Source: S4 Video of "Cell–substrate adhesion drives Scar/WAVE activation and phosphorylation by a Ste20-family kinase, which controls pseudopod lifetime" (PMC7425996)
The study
The authors examine phosphorylation of Scar/WAVE, part of a five-protein complex that promotes actin protrusions through Arp2/3, in Dictyostelium and mammalian cells, and test what it does in moving cells using mutants that cannot be phosphorylated or that mimic phosphorylation.

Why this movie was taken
To compare living Dictyostelium cells that differ only in their Scar. Four panels are stacked, labelled from top to bottom: Scar- (knockout); WT Scar (knockout expressing unmutated Scar); S8A Scar (knockout expressing Scar with eight serines changed to alanine, so unphosphorylatable there); S8D Scar (same serines changed to aspartate, phosphomimetic). Cells migrate under agarose in a folate gradient; the gradient direction is not marked. Imaging is DIC, with no fluorescent marker. 90 frames; the caption gives one frame per 3 s, but the printed clock runs 00:00 to 02:58, which fits about 2 s per frame if it is min:s. Scale bar 10 µm.

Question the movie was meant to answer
How do cell shape, movement and the size, duration and frequency of pseudopods compare among the four kinds of cell?

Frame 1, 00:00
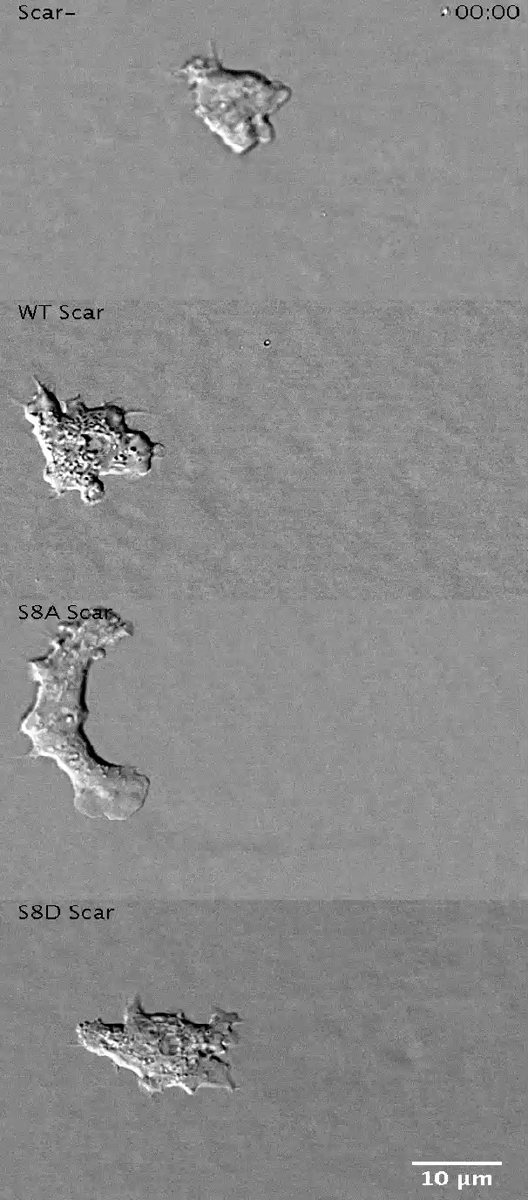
These are single Dictyostelium amoebae flattened under agarose and crawling in a folate gradient, so their edges show in DIC as they push out. Normally Rac activates the Scar/WAVE complex at the membrane, Scar's C-terminal end turns on Arp2/3, and branched actin drives a pseudopod forward while myosin II pulls in the rear. From other work, cells lacking Scar still move, partly by pressure-driven blebs and partly because WASP can stand in. The four cells differ in their Scar, so the comparison asks whether phosphate on these serines sets how large a pseudopod grows, how long it lasts and how often a new one starts.

At this moment the Scar-null cell is compact, with small rounded knobs that could be blebs. The WT Scar cell carries several blunt lobes and fine filopodia, suggesting more than one competing protrusion. The S8A cell is stretched into a long crescent ending in a broad, thin, organelle-free lamella, the texture expected of a dense actin network that excludes vesicles. The S8D cell has a ragged edge of short, pointed projections and no dominant lobe. One frame cannot show which projections are growing or retracting, and each genotype is represented by one cell.

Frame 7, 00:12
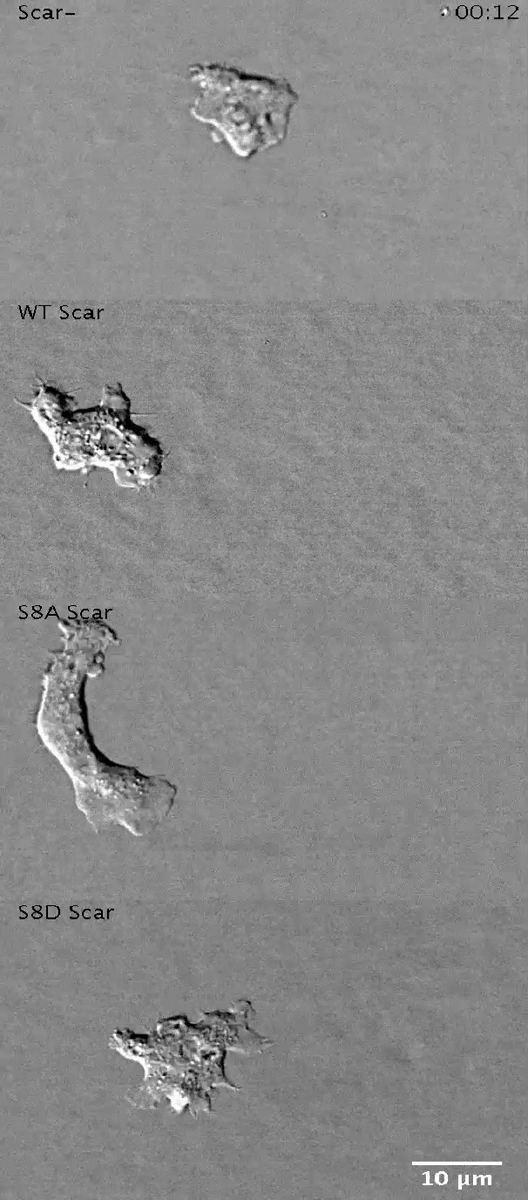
The cells now show how they turn protrusions over. The WT Scar cell swaps one for another: its lower knob is withdrawn by 00:08, leaving a thin strand that is probably a retraction fibre, while a blunt lobe emerges on the opposite flank and keeps growing, and a low sheet spreads under the front by 00:12. Scar complexes probably lose activity at one patch of membrane while Arp2/3-driven branching starts at another.

The S8A cell instead keeps feeding the same lamella, which advances about 3 µm as the opposite arm draws back slightly. Its spiky convex side smooths and pulls inward, consistent with myosin-driven retraction. This persistence would fit unphosphorylatable Scar staying active longer, but 12 s is too short to judge.

The S8D cell moves too, its front and rear both shifting 3–4 µm. Narrow projections extend at the front, and from about 00:06 a thin, clear sheet spreads about 3 µm from the underside near the rear, so phosphomimetic Scar does not limit this cell to spikes. Small protrusions therefore do not preclude translocation. The Scar-null cell barely travels; its knobs flatten into a broader edge, so only some may have been blebs.

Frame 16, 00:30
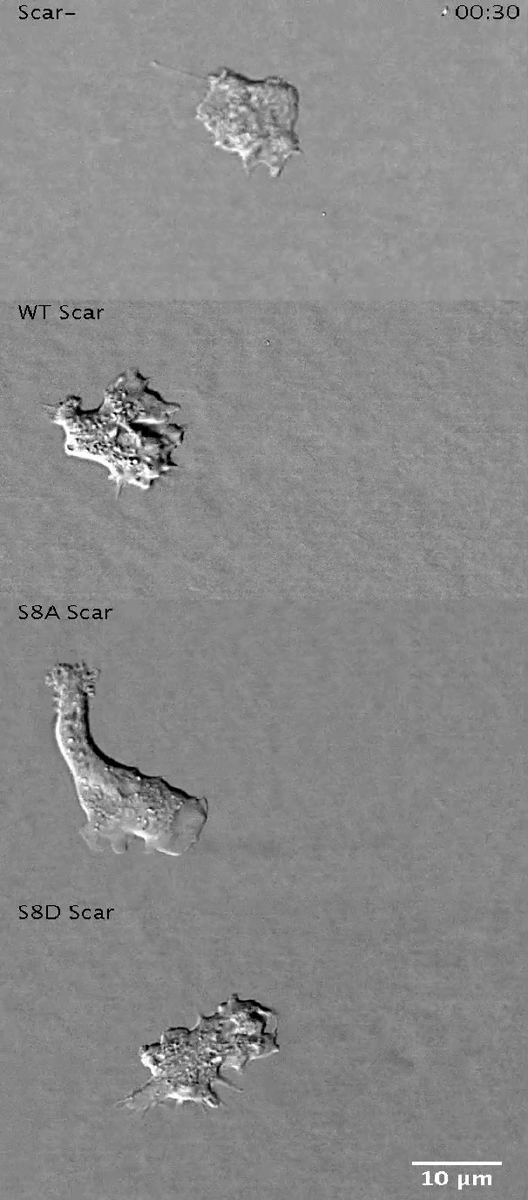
The S8A cell is now clearly polarised: its lamella advances a further 3–4 µm while the opposite arm shortens by about 5 µm into a narrow tail with a crumpled tip. Actin assembly at one end is thus matched by retraction at the other, probably by myosin II. The same front has lasted 30 s and also spreads thin scallops along its underside, supporting the persistence suggested earlier.

The WT Scar cell keeps several fronts in play. A thin lobe spreads from its upper flank and a second forms beside it across a cleft, whereas the low sheet that had spread under its front by 00:12 frays by 00:16 and shrinks to a thin strand by 00:24, a lifetime of some 15 s. The rear follows.

The S8D cell's narrow leading arm fills out, so it can make a modest lobe. Its thin rear sheet frays into fine strands by 00:28 as the rear pulls in, having lasted about 20 s. The Scar-null cell extends small pointed projections, which look more actin-driven than bleb-like, perhaps through WASP, and trails a long thread, probably a retraction fibre.

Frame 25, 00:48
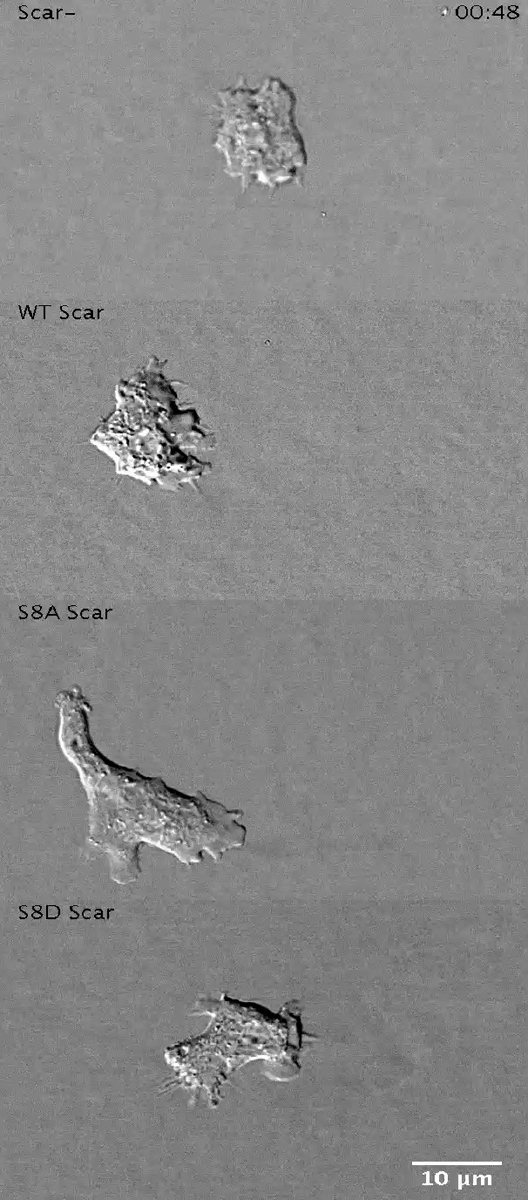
The S8A cell now splits its front. Its leading lamella pushes on about 4 µm but changes from a smooth sheet to a notched, finger-edged one, while one scallop on the underside grows roughly 3 µm into a second, blunt pseudopod from about 00:40. Scar has probably become active at a separate membrane patch without shutting off the first. This qualifies my earlier emphasis on one persistent front: S8A protrusions are large and long-lived here, but not exclusive. The tail shortens by almost 3 µm, so the cell stays stretched.

The WT cell pulls in its rear knob by about 00:40 and tapers to a point, its rear gaining about 4 µm against 3 µm at the front. Its neighbouring lobes broaden and the cleft between them largely closes, so they now act more like one ruffled front.

The S8D cell keeps pace, its front advancing nearly 3 µm with spikes and, by 00:48, a small thin lobe beneath. The Scar-null cell shifts least, loses its trailing thread, and makes only short points.

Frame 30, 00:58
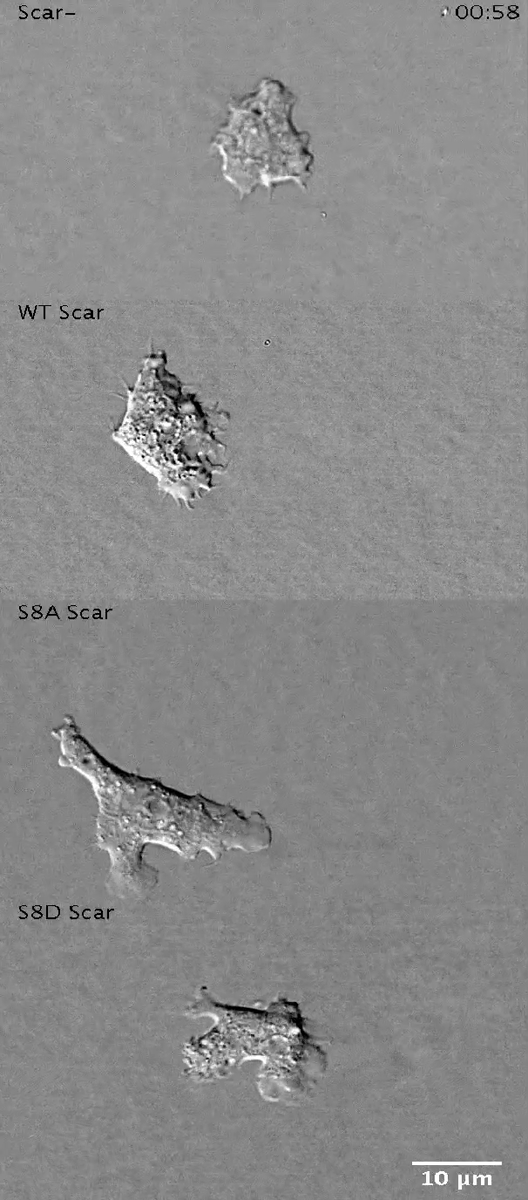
The S8A cell now runs two fronts at once: its leading lamella gains about 3 µm, and its notched edge rounds into a smooth, blunt lobe, while the second pseudopod lengthens by another 1.5–2 µm. Neither front yet suppresses the other, so the cell becomes three-armed as its tail shortens by about 3 µm. Sustained Scar activity at both patches would explain this, but Scar itself is not visible.

The S8D cell again makes sheets as well as spikes. Its small underside lobe grows about 2 µm into a thin, rounded pseudopod, and another thin lobe replaces the leading spike by 00:58. Phosphomimetic Scar therefore probably still supports branched actin assembly. Its rear follows, leaving a narrow, bead-tipped arm.

The WT cell adds a thin sheet at its lower edge from about 00:50 and draws its rear forward about 2.5 µm, becoming broad across its direction of travel. The Scar-null cell spreads at its base, with edges scalloped between short points, probably under cortical tension, but barely travels.

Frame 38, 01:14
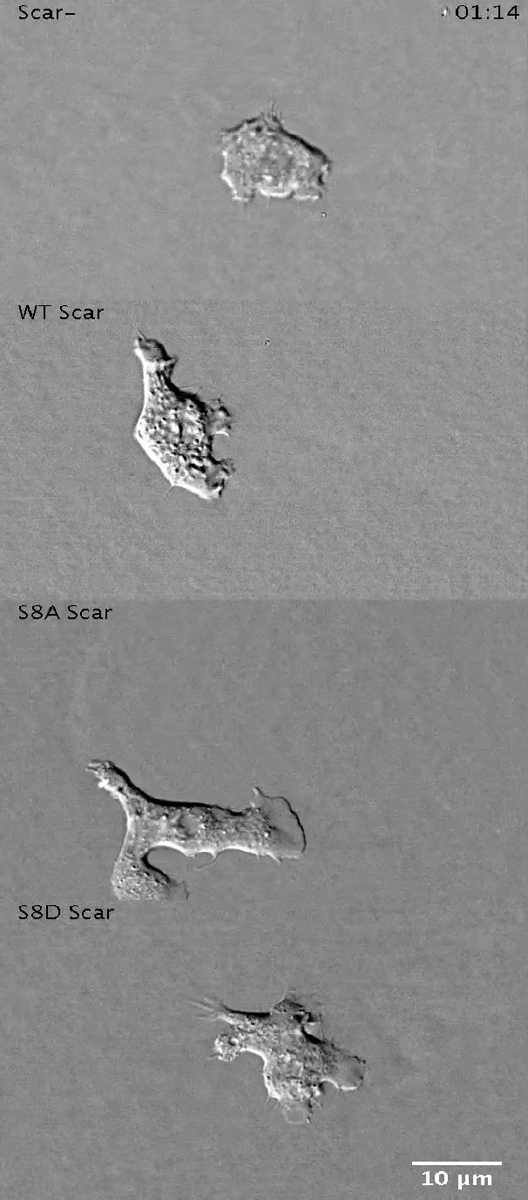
The S8A cell now feeds two fronts by emptying its rear. Its leading lamella advances nearly 4 µm and fans from about 4 to 8 µm wide, while the tail tip retracts about 6 µm. Granular cytoplasm fills the second pseudopod, which was mostly clear, and a new thin lobe extends from its side. The panel edge cuts off its end, so its full length is hidden. Both fronts persist, consistent with prolonged Scar activity, while rear contraction probably helps push cytoplasm into them.

The WT cell nearly stalls in its direction of travel: its leading edge gains little and its rear flank draws in about 2 µm. It elongates sideways instead, its upper end pushing out about 2 µm into a necked, blunt arm. The cleft between its front lobes reopens, so they had not stably merged.

The S8D front advances over 4 µm, passing through a spiky edge at 01:04–01:08 before a blunt lobe forms, and its rear arm frays into retraction fibres.

The Scar-null cell travels more than before: its apex collapses about 4 µm, leaving fine threads, while its base gains only about 1 µm.

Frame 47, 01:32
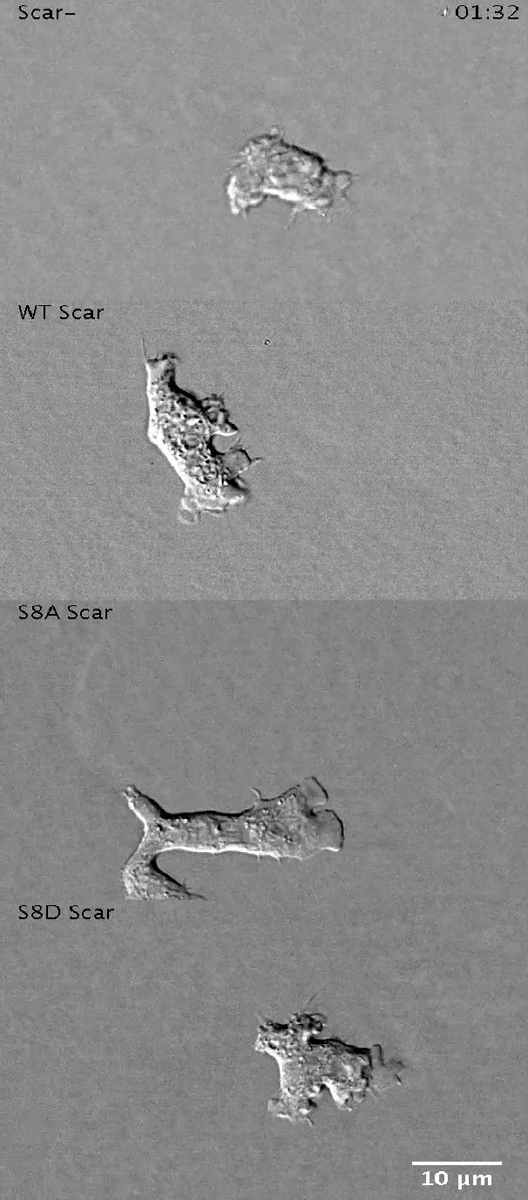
The S8A cell's leading front now divides within itself: small notches at its margin around 01:20 deepen into a cleft, leaving two thin, organelle-free lobes by 01:32. The front still advances about 4 µm and the tail shortens by about 5 µm. Actin assembly probably falters locally at the cleft while Scar-driven branching continues on both sides. The lower pseudopod persists, but its side lobe narrows to a spike, so not every S8A protrusion grows large.

The S8D cell turns its front over faster. Its blunt lobe becomes spiky by about 01:26, then a thin, irregular sheet appears beyond it by 01:32. The cell gains about 4 µm as its rear arm collapses, so brief protrusions still add up to comparable travel.

The WT cell resumes protruding: its middle lobe extends about 3 µm, the cleft persists, and thin lobes appear at its lower end from about 01:24. The Scar-null cell arches its base and extends spikes and a small rounded knob, possibly a bleb, at one side.

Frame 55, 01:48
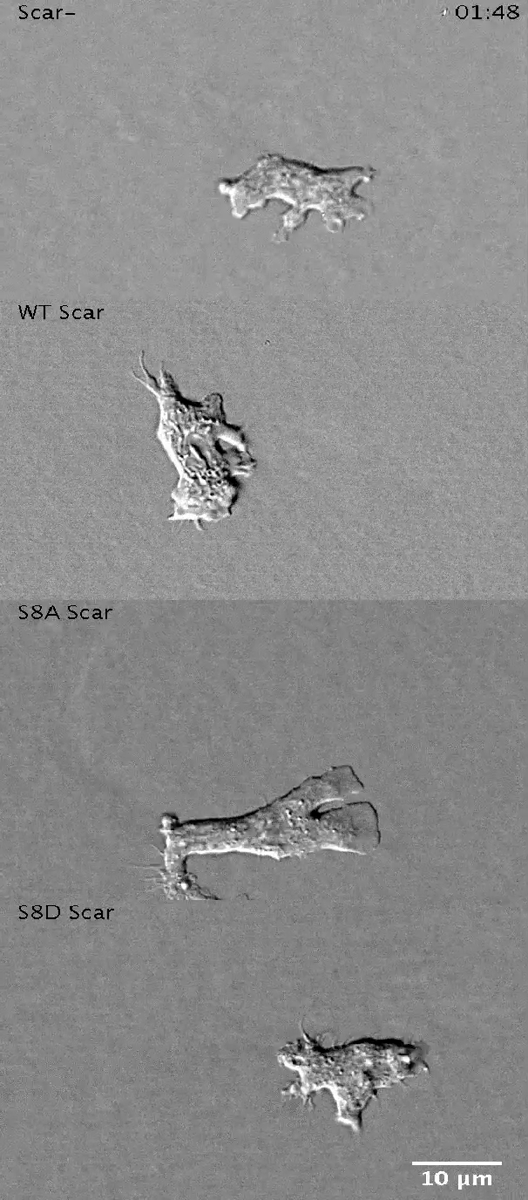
The S8A cell shifts its effort from two fronts to one: the second pseudopod, active for about a minute, withdraws. From about 01:36 its outer side pulls inward, the arm narrows, and many fine retraction fibres are left behind, so adhesions are peeling and actin assembly there has probably slowed or stopped, although the panel edge hides its end. S8A protrusions can therefore lose out, which qualifies the earlier picture of two fronts coexisting. The main front gains another 4 µm as the tail rounds to a knob. Its cleft deepens because both lobes advance past a stationary base, as expected if assembly has stopped only there.

The S8D cell absorbs its irregular sheet by 01:38, passes through a ragged edge and regains a blunter front, moving about 2.5 µm.

The WT cell pulls in its rear, leaving two long fibres, while its middle lobes stop gaining and its lower lobe rounds out, then turns spiky.

The Scar-null cell elongates by about 3 µm. A small knob bulges from one end at 01:34 and swells into a smooth, rounded lobe by 01:38, an onset fast enough to suggest a bleb. By 01:46 the lobe is angular but has not been withdrawn, so a new cortex has perhaps stabilised it. Blunt projections grow on the cell's underside.

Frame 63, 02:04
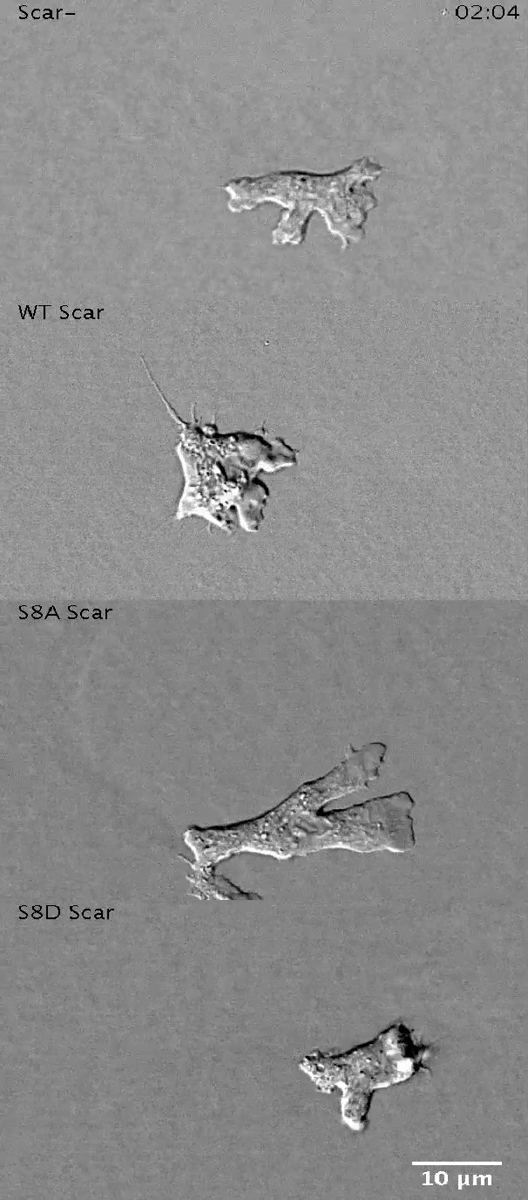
The WT cell rebuilds its front within seconds. Its body rounds by 01:54, then two thick, blunt lobes push out side by side. The upper gains about 4 µm and becomes pointed and spiky by 02:02, while the lower stays rounded. The rear follows by about 2 µm, with a retraction fibre still anchored behind. Brief Scar activation at fresh patches would explain this cycle, though such smooth, sudden lobes may also be helped by pressure.

The S8A cell instead keeps feeding both halves of its split front. Each advances 3–4 µm while the cleft base barely moves, so the lobes diverge into a Y. The upper lobe narrows and roughens by 02:04, perhaps beginning to lose the competition. The tail knob is absorbed, and the withdrawing pseudopod still drags on fibres. A thin curved edge beside it, in view from about 01:50, could be the pseudopod's hidden end or another cell.

The S8D cell's front turns aside, its spiky edge gaining only about 1 µm as the rear pulls in and the underside arm blunts. Its footprint shrinks by about a sixth, so the cell probably thickens as it stalls. The Scar-null cell remodels blunt underside projections and shifts about 1.5 µm.

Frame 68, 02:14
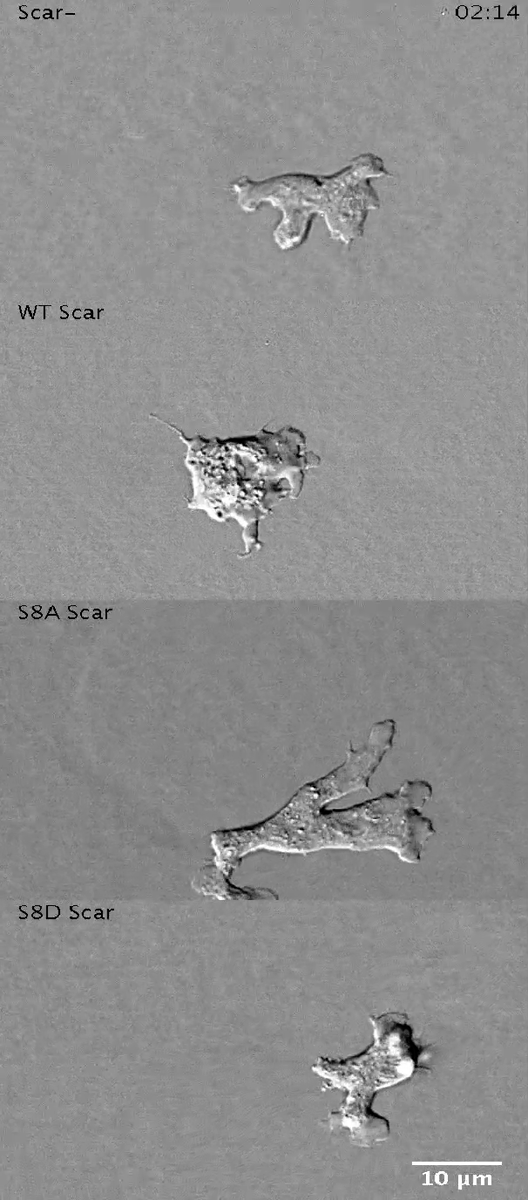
The S8A cell draws its withdrawn pseudopod out into a thin, beaded strand as its rear corner moves on by about 3 µm. Thin, rounded sheets spread around the foot of this strand by 02:12. They could mean that Arp2/3-driven assembly has resumed at the pseudopod's hidden end, but the strand above them keeps thinning, so a neighbouring cell arriving there is at least as likely. The narrow upper lobe gains nearly 3 µm, weakening my guess that it was losing. The other half gains about 2 µm as a notch from about 02:10 divides its edge into two lobes, so this front begins to split a second time.

The S8D cell abandons its spiky front, which barely moves, and protrudes at two other places. Its underside arm spreads from 02:06 into a thin foot about 6–7 µm wide, and a small lobe emerges beside the old front from about 02:10. Phosphomimetic Scar thus still permits quick new sheets.

The WT cell converts its pointed lobe into a broader front, while its lower lobe narrows to a stalk and its retraction fibre shortens by about half. The Scar-null cell smooths its projections but shifts only about 1 µm.

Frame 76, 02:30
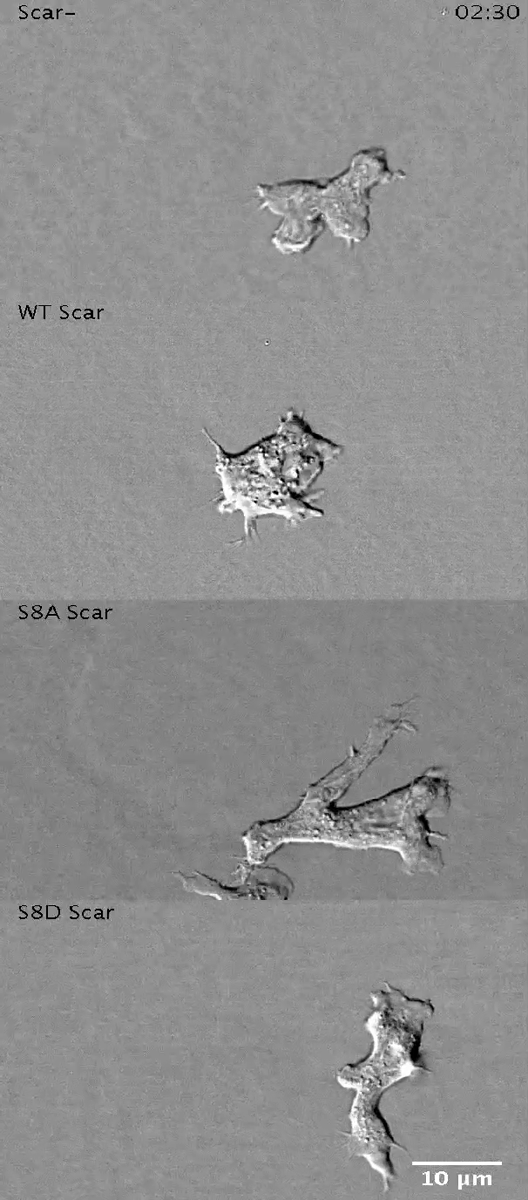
The S8D cell turns its side arm into a second end. The thin foot narrows from 02:16 and pushes out another 4–5 µm, ending in a spiky point, while the opposite end spreads about 3 µm into an irregular, blunt lobe. As the old rear draws in almost 3 µm, the body stretches to about 23 µm, so S8D cells do not stay compact. Actin assembly probably drives both ends, though pressure may help fill the arm.

The S8A cell's fronts turn ragged. Its narrow upper lobe gains about 3 µm but ends in fine strands, and the other half gains about 2 µm while its new notch deepens into a second cleft. The rear corner follows by over 3 µm, stretching the beaded strand behind it. The sheets at the strand's foot now spread to both sides with granular cytoplasm between them, more like a separate cell passing the rear than an S8A front.

The WT cell sprouts filopodia, then blunt points at its front. Its rear fibre swings abruptly by 02:16, so its attachment slipped or released. The Scar-null cell moves little more than 1 µm overall, one end drawing in about 2.5 µm as the other gains under 2 µm, with arcs inside one lobe that could be old cortex left by blebs.

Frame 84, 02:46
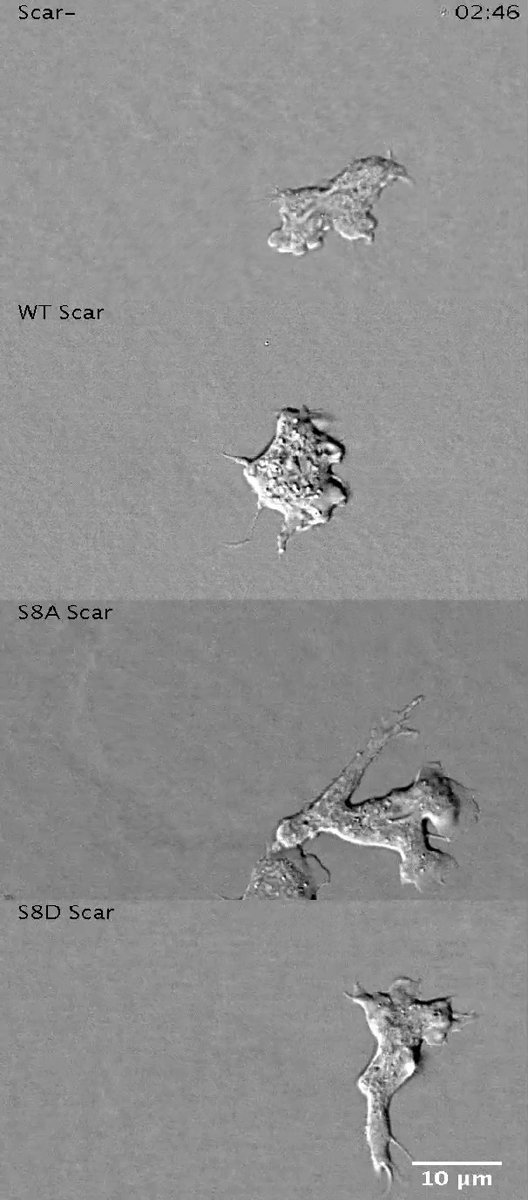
The S8D cell resolves its two-ended state: its upper end spreads from about 7 to 12 µm across and gains about 3 µm sideways, with thin lobes and spikes, while the opposite arm stops advancing, thins and leaves fine fibres. Actin assembly has probably stopped in that arm, turning a front into a tail.

The S8A cell also favours one front. Its broad half gains about 3 µm behind a thin ruffled edge as the rear follows by about 4 µm, whereas the narrow lobe stops advancing and thins to a tapered strand, so it is losing as I first guessed. The broad half carries a cleft of its own, whose base barely moves while the lobe above it advances. The beaded strand shortens into the rear, and a granular body with its own thin sheet slides up against it, so this is probably a neighbouring cell.

The WT cell pushes out smooth blunt lobes by 02:32 and another by 02:36, fast enough that pressure may help. Spikes follow, and its rear gains about 3 µm against little net front advance. The Scar-null cell retracts a corner and forms small rounded knobs, possibly blebs, travelling only about 1 µm.

